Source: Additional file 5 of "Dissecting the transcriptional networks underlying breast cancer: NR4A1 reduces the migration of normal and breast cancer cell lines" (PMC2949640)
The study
The authors force expression of the transcription factor NR4A1, an orphan nuclear receptor, in human normal mammary epithelial and breast cancer cell lines, and test migration, proliferation, apoptosis, adhesion and signalling.

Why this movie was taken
It is the time-lapse version of their scratch wound assay. The cells are MCF-10A, an immortalised human mammary epithelial line, stably infected with a retrovirus carrying full-length NR4A1 and selected with puromycin. A confluent monolayer was scratched with a 200 µl pipette tip, washed, and kept at 37°C without carbon dioxide in Leibovitz-based assay medium, described as otherwise the same as the scratch assay medium (2% horse serum, EGF, insulin, hydrocortisone, cholera toxin). Single panel, greyscale transmitted light, no fluorescent marker. One field was imaged every 10 min for 24 h (145 frames). No clock or scale bar is visible in the frames supplied. Empty-vector control cells are in a separate movie, Additional file 4.

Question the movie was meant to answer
How do NR4A1-expressing cells behave at a scratch wound over 24 h, and what do cell movement, spreading and division each contribute to any change in the open area?

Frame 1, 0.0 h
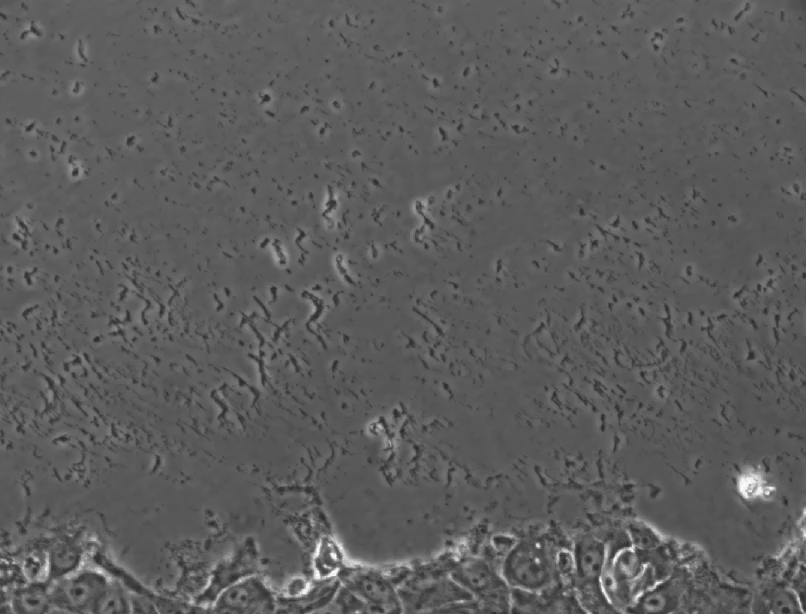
MCF-10A cells form an adherent epithelial sheet, held to each other by cadherin junctions and to matrix by integrins. When a scratch removes their neighbours, edge cells normally gain a free border, polarise, and push out Rac- and actin-driven lamellipodia. They pull on followers through their junctions, while EGF in the medium supports both motility and division. A gap can therefore shrink because cells crawl, because they flatten and spread, or because division adds cells. This movie asks how those contributions play out when cells carry forced NR4A1, a nuclear receptor that would act mainly by changing gene expression. Its level is not visible here, and any effect needs the empty-vector movie for comparison.

The sheet is freshly wounded and has not visibly begun to advance. Only one margin is in view, so progress can be judged from this front alone. Edge cells are still packed together, their nuclei and nucleoli distinct, and the margin is ragged, with bright, thick or rounded cells that were probably damaged or partly detached. No broad, thin lamellipodia are evident. The streaks and flecks across the cleared area are probably matrix and adhesion remnants torn from removed cells, so the front may cross a patterned substrate rather than clean plastic. The bright clump ahead of it is probably a dead or detached cell.

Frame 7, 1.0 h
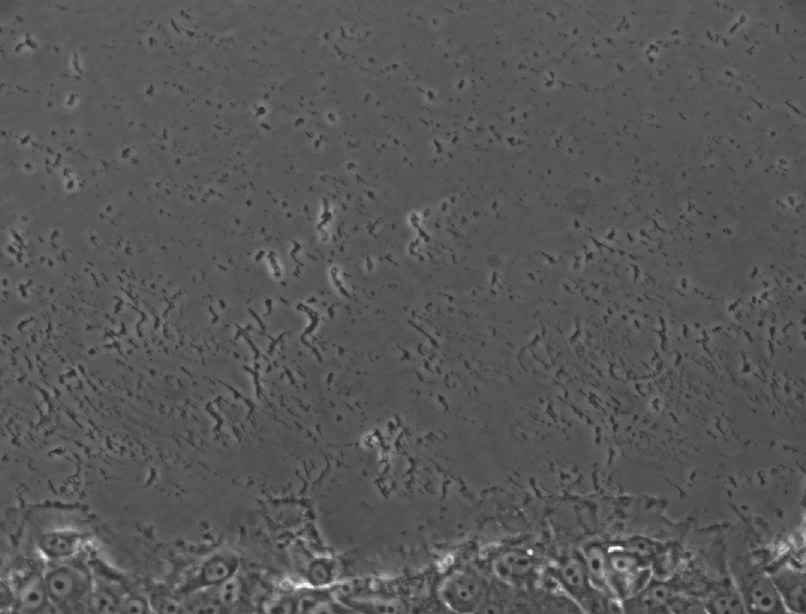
Within the first hour the edge cells have begun to advance, mostly by spreading. Thin, low-contrast lamellae now reach into the cleared area along much of the margin, clearest where one fills the deep notch in the sheet, progressively from about 0.3 h. Actin polymerisation driven by Rac and Arp2/3 probably pushes these edges out, though the movie has no actin marker. Thick, bright cells at the edge have flattened enough to reveal their nuclei, suggesting that many were rounded by the scratch and are re-adhering rather than dying.

At least one edge nucleus also moves forward, so cell bodies are starting to follow, but less than the lamellae. The front is uneven, with a concave stretch lagging. No division is evident, so this early gain comes from spreading and some crawling. The loose clump reached the margin within about 10 min and is no longer distinct by 0.5 h. That is too fast for ordinary crawling, so it probably drifted or was pulled by a tether.

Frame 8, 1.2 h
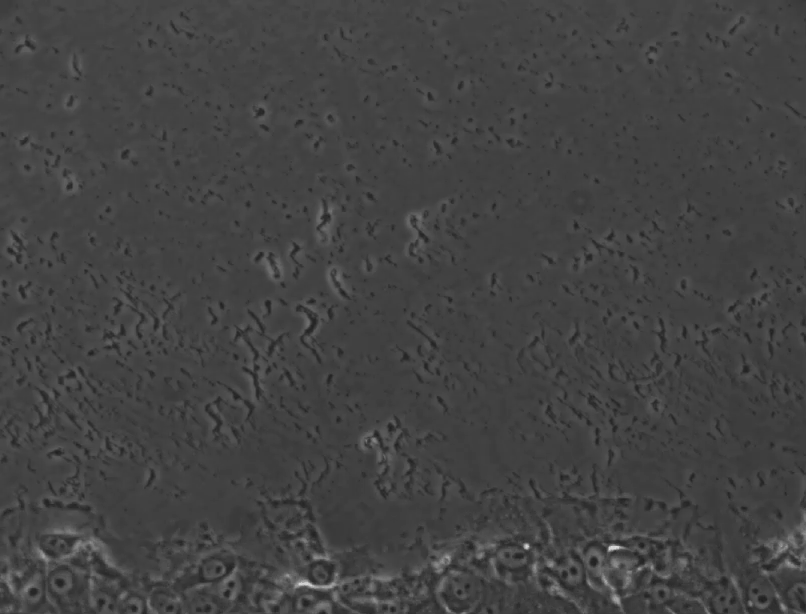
The edge cells are still gaining ground mainly by pushing out thin lamellae rather than moving their bodies. Over these 10 min the lamella right of centre creeps forward and widens sideways over the residue, while the nuclei behind it shift very little. This fits protrusion running ahead of cell-body translocation: actin assembly probably extends the edge, and new integrin adhesions must take hold before myosin can pull the bulk of the cell after it.

The advance is local. The concave stretch near the centre still lags, and the cells at the left margin hold their earlier lamella with little clear gain. Neighbours therefore seem to protrude independently rather than as one coordinated front. No division is evident, so proliferation has not visibly contributed. The whole field dims, which makes thin edges harder to judge but is not a cell response.

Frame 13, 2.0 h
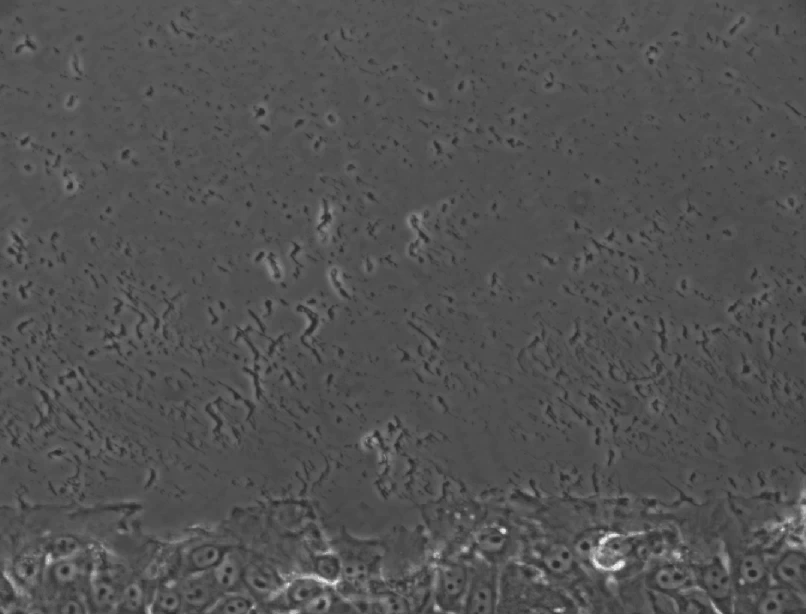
The sheet is now following its lamellae, and the lagging edge cells are catching up. Against the fixed residue, several edge nuclei have moved modestly forward and nuclei of follower cells have come into view behind them. Crawling therefore adds to spreading, probably as myosin contracts behind newly formed adhesions and junctions transmit the pull rearward.

In the central notch, a cell spreads a broad lamella with its nucleus close behind. On both flanks, lamellae fill gaps, and the thick cell at the left margin flattens. Meanwhile the earlier lamella right of centre barely advances, so the front evens out more than it leaps ahead; that weakens my reading of wholly independent neighbours. Dark residue lines up along these edges, perhaps swept together by the membrane or resisting its advance.

One cell near the right margin develops a bright, rounded rim from about 1.7 h. A nucleus with a distinct nucleolus stays visible inside that rim through 2.0 h, which argues against mitosis; the cell is probably contracted, partly detached or lying over a neighbour. Division has no visible contribution yet.

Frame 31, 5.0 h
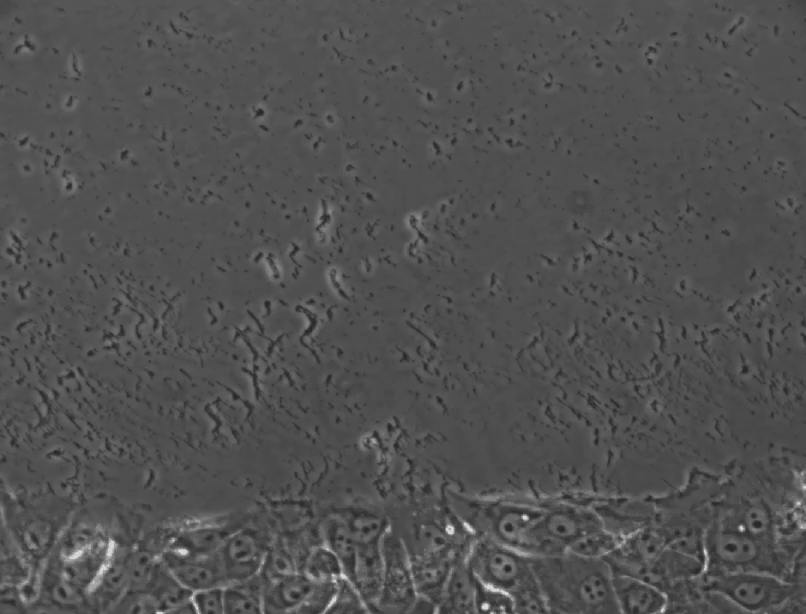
The edge is largely stalled while cell bodies crowd up behind it. Right of centre, the margin stays almost on the same line of residue from 2 to 5 h, yet nuclei move forward until they sit just behind it, so translocation is catching up with earlier spreading rather than opening new ground. The central and left recesses fill in, straightening the front.

That taut, smooth margin could reflect contractile actomyosin running along it, or residue limiting new adhesion; neither can be distinguished here. The exception is near the right margin, where from about 3.5 h a lamella pushes over the residue, leaving a dark, ragged rim at its edge. Large, clear nuclei behind it suggest flattened cells. Elsewhere, bright borders and thick cells at left probably mark contraction or crowding.

The bright-rimmed cell flattens by about 3.5 h, with an intact nucleus visible within the rim and no daughters, arguing against mitosis. I see no clear division, so movement and spreading still account for the gain.

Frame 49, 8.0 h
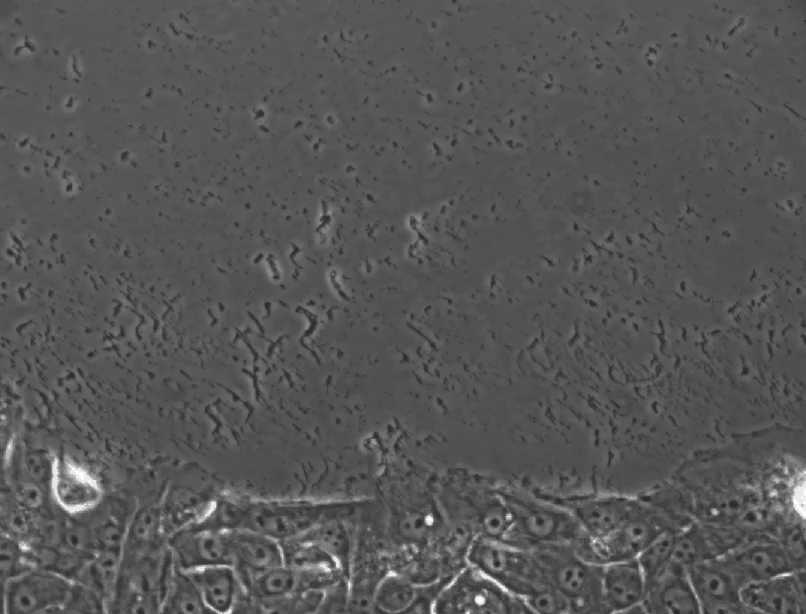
The sheet advances at its flanks while the middle of the front stays pinned, and a follower divides behind it. At the right margin one broad lamella pushes on over the residue, and from about 7 h cells at the left do the same. Between them the margin right of centre holds its line, and a second straight, bright-edged stretch forms left of centre from about 6 h. Nuclei behind it shift sideways more than forward. The flanks cross dense streaks while the stalled cells face clearer ground, which weakens my residue explanation and favours tension along the edge, probably a contractile actomyosin cable.

The thick left cell moves up to the edge, rounds, blebs at about 7 h, then draws out into a teardrop by 8 h. Its nucleus and nucleolus stay visible while it is round, so this is contraction and partial re-spreading rather than division.

The clear mitosis is in a follower about four nuclear diameters behind the margin. It rounds by 6.8 h, two parallel chromosome plates separate at 7.0 h, and two round daughters lie side by side at 7.2 h, flattening again by about 8 h. One division so far behind the edge adds a cell to the sheet but opens no new ground by itself.

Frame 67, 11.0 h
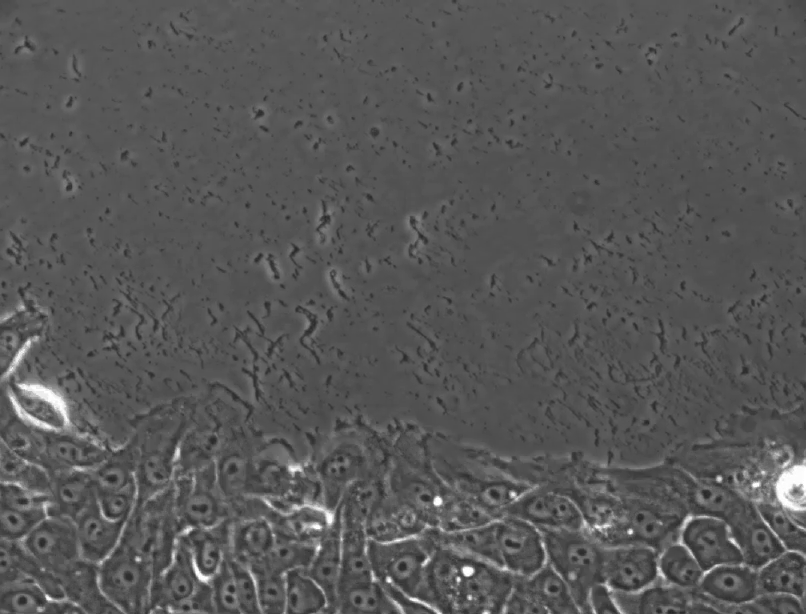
The stalled front has been released, and the sheet now advances by crawling as well as protrusion. The taut, bright margin left of centre fades between about 9 and 9.5 h and gives way to ragged lamellae. Beside it, a lobe pushes roughly three nuclear diameters over the residue, with nuclei following close behind its edge from about 10 h. The pinning was therefore temporary. If an actomyosin cable held the edge, it probably disassembled as Rac-driven protrusion took over.

At the far left, cells stream ahead, and elongated cells behind suggest that junctions transmit the pull. The thick cell travels forward with this front, its nucleus still visible, so it is probably alive but poorly spread. Right of centre the margin also moves, though less, and the right lamella gains little. By about 10.8 h a short stretch there has turned smooth and bright-edged again.

The very bright, round cell at the right margin persists for these 3 h, too long for ordinary mitosis and more like dying or detachment. A pair of bright-edged followers behind it contracts and relaxes with intact nuclei, so they are not dividing. More nuclei come into view as followers move up, and I see no further division; the one pair born at 7 h cannot account for this advance.

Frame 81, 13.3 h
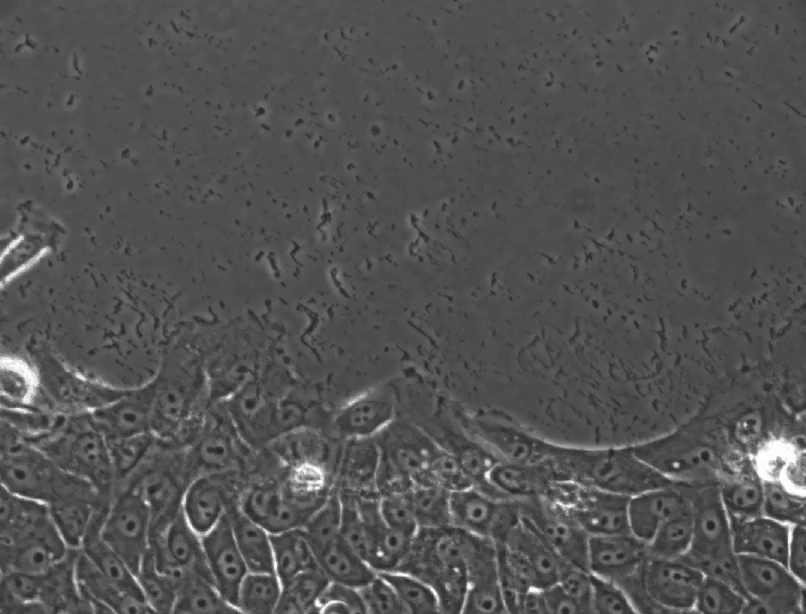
The front is splitting into advancing lobes joined by taut arcs. Left of centre, lamellae gain roughly three more nuclear diameters and the leading nuclei gain nearly as much, so this lobe is crawling rather than just thinning. The central point and right flank also push out. Between these two, the margin gains only about half a nuclear diameter, and the short bright stretch there widens by about 12 h into a smooth, concave arc; a second arc forms behind the left lobe by 13 h. Such curves suggest an edge under tension, probably from actomyosin, anchored where neighbours adhere and protrude. My "released" reading therefore holds only locally.

The far-left leader runs ahead, long and thick-sided, with no connection to the sheet visible in the field. The thick cell behind it rounds up again.

Left of centre, bright granular material within the sheet compacts by about 12.5 h, and surrounding membranes fan toward it by 13.3 h, probably a dying cell being extruded. The bright mass at right becomes irregular and double, but shows no daughter nuclei. Followers move up, and I see no division in this interval.

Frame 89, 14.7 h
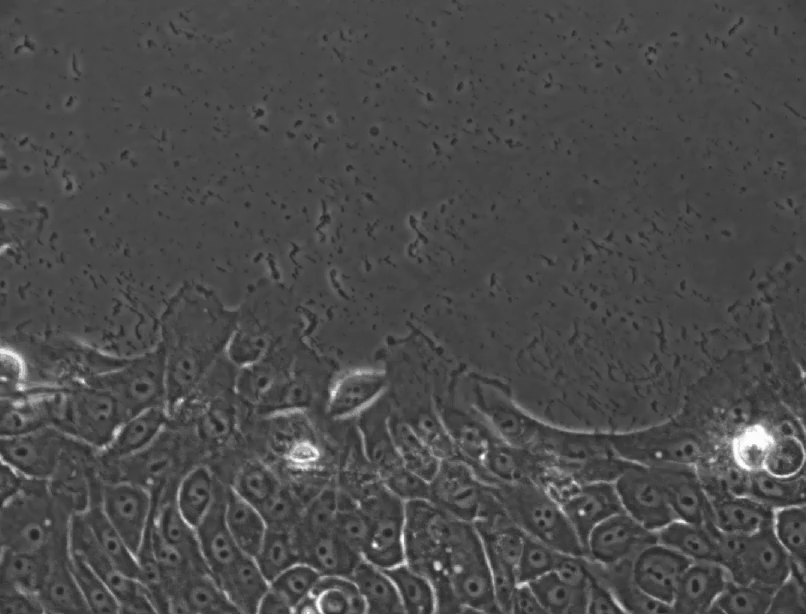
The sheet moves forward as a body, with followers shifting along with the leading cells. Measured against the fixed residue, nuclei behind the arc right of centre move roughly half a nuclear diameter forward and as much again to the left, so junctions are probably transmitting pull obliquely toward the left lobe. The arc itself gains about 0.6 of a nuclear diameter and stays smooth, so it keeps pace with the cells beneath it rather than holding them back, although it lags behind the lobe. At its right, a thin lamella pushes about two nuclear diameters further while a probable nucleus inside it gains less than one; the gain there is mostly protrusion so far.

The left lobe gains over one nuclear diameter, its nuclei roughly keeping pace, confirming crawling. Near the central point, a cell shortens into a thick, bright-edged lens, its nucleoli still visible; that is contraction, not mitosis. The far-left leader leaves the field by 13.8 h, and only a lamella is visible at 14.7 h.

The compact granular body persists and rides forward with the sheet, so its extrusion is incomplete. The paired bright mass is also carried along, one partner now a pale-centred ring, possibly swollen and dying. I see no new daughter pair.

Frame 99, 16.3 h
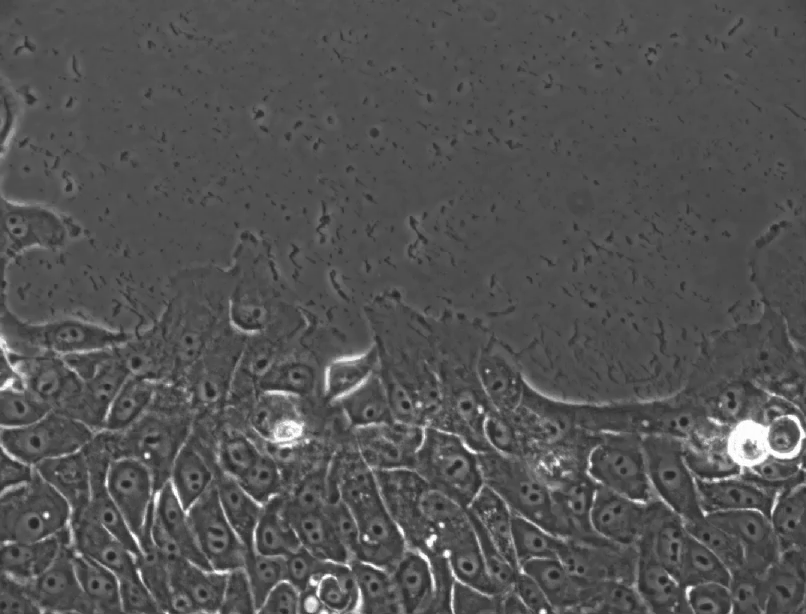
The sheet keeps moving as a crawling collective, and the taut arc travels with it. At the central point, a fan-shaped lamella pushes forward and broadens, clearing a wide thin zone ahead of nuclei that follow by roughly a nuclear diameter. The left lobe and its nuclei gain slightly more. The arc advances just over a nuclear diameter, staying smooth and bright-edged and again keeping pace with nuclei behind it, so any actomyosin tension there shapes the edge without stopping it.

At far left, a cell body with a clear nucleus follows the earlier lamella into view. The lamella at right spreads sideways over the residue from about 15.5 h, while the probable nucleus within it gains only about a third of a diameter. The lens-shaped cell stays contracted but moves forward.

The bright mass barely moves while neighbours advance, suggesting loose attachment; its ring-like partner now shows internal structure, weakening my swollen, dying reading. One follower's nucleus contains a dark bar that changes orientation, but the cell stays flat without separating daughters, favouring a nucleolus over a metaphase plate. I see no division in this interval.

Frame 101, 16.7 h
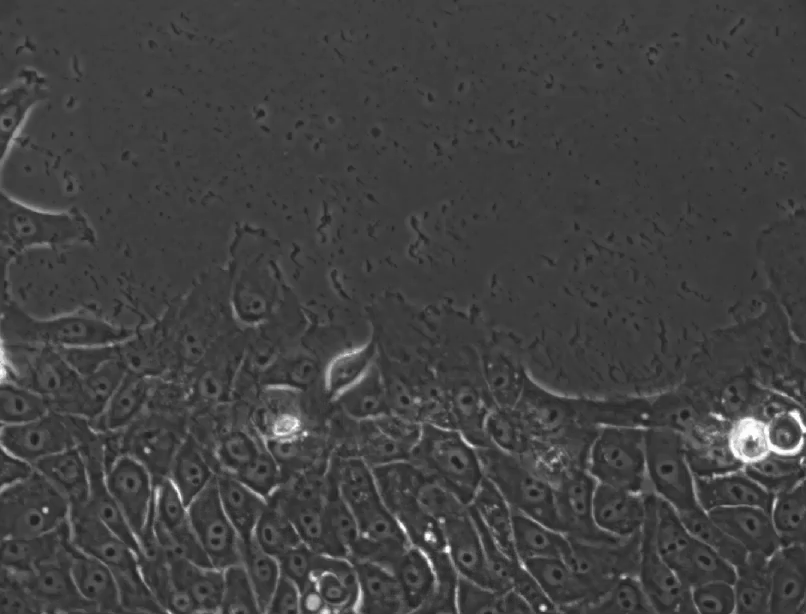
The scattered cells at far left are crawling back into view and probably pulling on one another. The upper one brings its nucleus into the field and pushes its ragged tip past the residue. The cell below extends its protrusion by about a third to half of a nuclear diameter, while its nucleus shifts less. Their shared border becomes a smooth, bright-edged concave arc, suggesting that they adhere just at or beyond the field edge, with actomyosin probably tensing the span. The upper cell may be the earlier leader, but its identity was lost off-field.

In the left lobe, the leading cell lengthens and its nucleus moves forward behind a narrow lamella, which is crawling. The arc right of centre creeps on only slightly. The lens-shaped cell is drawn out toward the front, more like stretching than rounding for division.

One follower's paired dark bars become two rounded spots within an intact nuclear outline, so they are nucleoli rather than anaphase chromosomes. I see no division here. The darker field makes thin edges uncertain.

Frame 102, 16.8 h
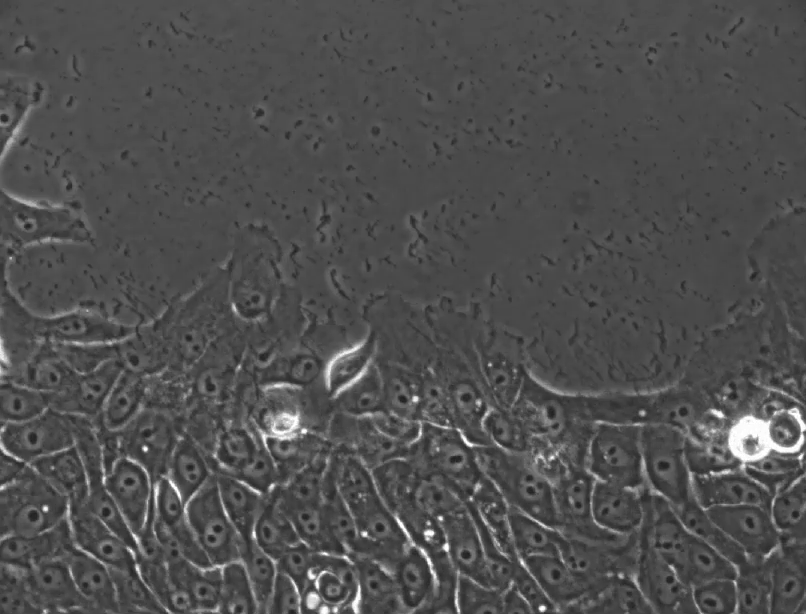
The sheet barely advances in these 10 minutes: it is mostly consolidating its existing protrusions. The left lobe's leading nucleus moves forward by about a fifth of its diameter while the tip ahead of it holds almost still, so its cell body is catching up with its protrusion. Nearby follower nuclei creep forward by a similar or smaller amount, consistent with slow pulling through junctions.

The lamella near the right margin appears to widen sideways over the residue, although restored field brightness also makes its thin edge easier to see. The taut arc beside it keeps its shape with no clear gain.

The scattered cells at far left do not continue their inward crawl. The upper nucleus stays at the field boundary and the lower cell's tip no longer extends, suggesting stop-start motility.

The bright granular body remains in the sheet, so extrusion is still incomplete. Follower nuclei with paired nucleoli stay intact, and no division is seen.

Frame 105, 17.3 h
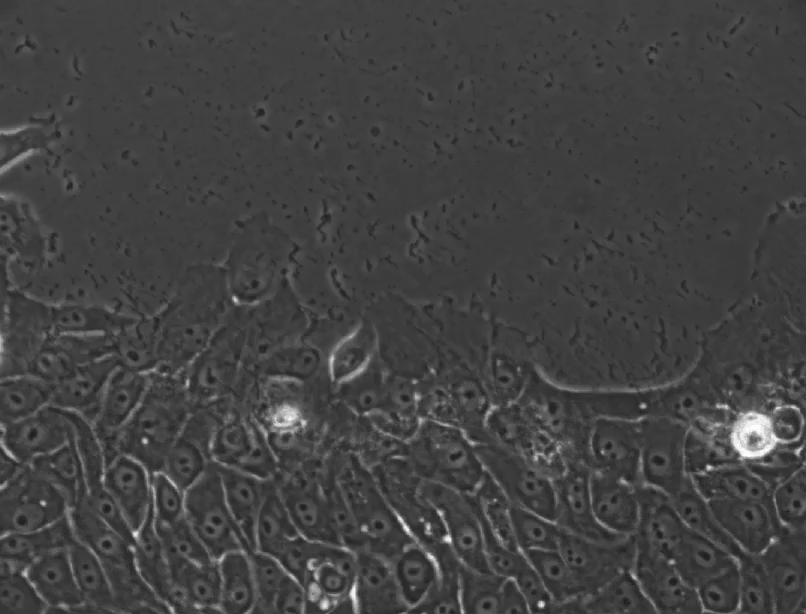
The left lobe keeps crawling while the lower scattered cell at far left loses its grip. The lobe's leading nucleus moves forward by about half its diameter, and lamellae broaden the lobe on both shoulders, so translocation and spreading both add ground. Beside it, the leftmost sheet cells lose their thick edges and flatten over part of the neighbouring gap.

At far left, the lower cell's pointed protrusion collapses between 17.0 and 17.2 h, its nucleus shifts back toward the field edge, and its arc with the upper cell disappears. Such quick recoil probably means an adhesion gave way under tension, so their pulling did not bring lasting gain. The upper cell does not recoil with it: its nucleus slips off-field, but it keeps a thick-edged protrusion stretched over the residue.

The arc's base barely advances. Its left anchor creeps inward while its smooth edge extends up the right flank, probably as tension recruits more of the margin. The lens-shaped cell widens around an intact nucleus, favouring re-spreading. The bright pair's ring loses its halo, though dimmer imaging contributes; its fate is unclear. No division is seen.

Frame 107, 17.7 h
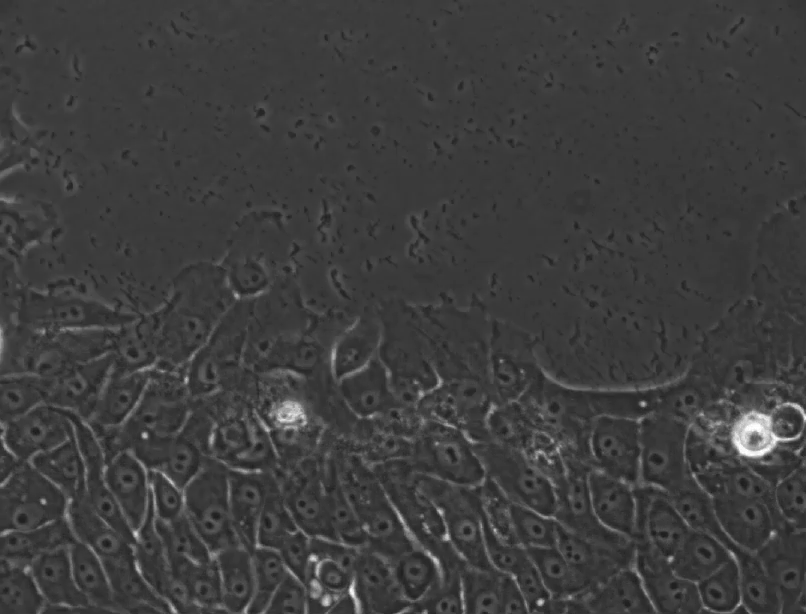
The sheet gains little overall as the left lobe widens and its followers catch up. The leading nucleus and lamella tip nearly hold position, while the neighbour on the left shoulder pushes its lamella into a rounded front and its nucleus follows. This cell is crawling, so the lobe is probably becoming a multicellular leading edge.

At far left, the upper cell first withdraws and loses its thick-edged shape, then spreads a ragged protrusion in a new direction by 17.7 h, while the lower cell extends again. That fits adhesion loss followed by renewed, reoriented Rac-driven protrusion.

The taut arc's base stays put, but its bright right end shortens by 17.5 h, giving way to low-contrast membrane; tension's spread up that flank was therefore temporary. The lens-shaped cell keeps widening and its bright borders weaken, supporting re-spreading. The bright pair's ring regains its halo, so its earlier loss was not a lasting change. Nuclei with bar-shaped nucleoli stay intact; I resolve no division.

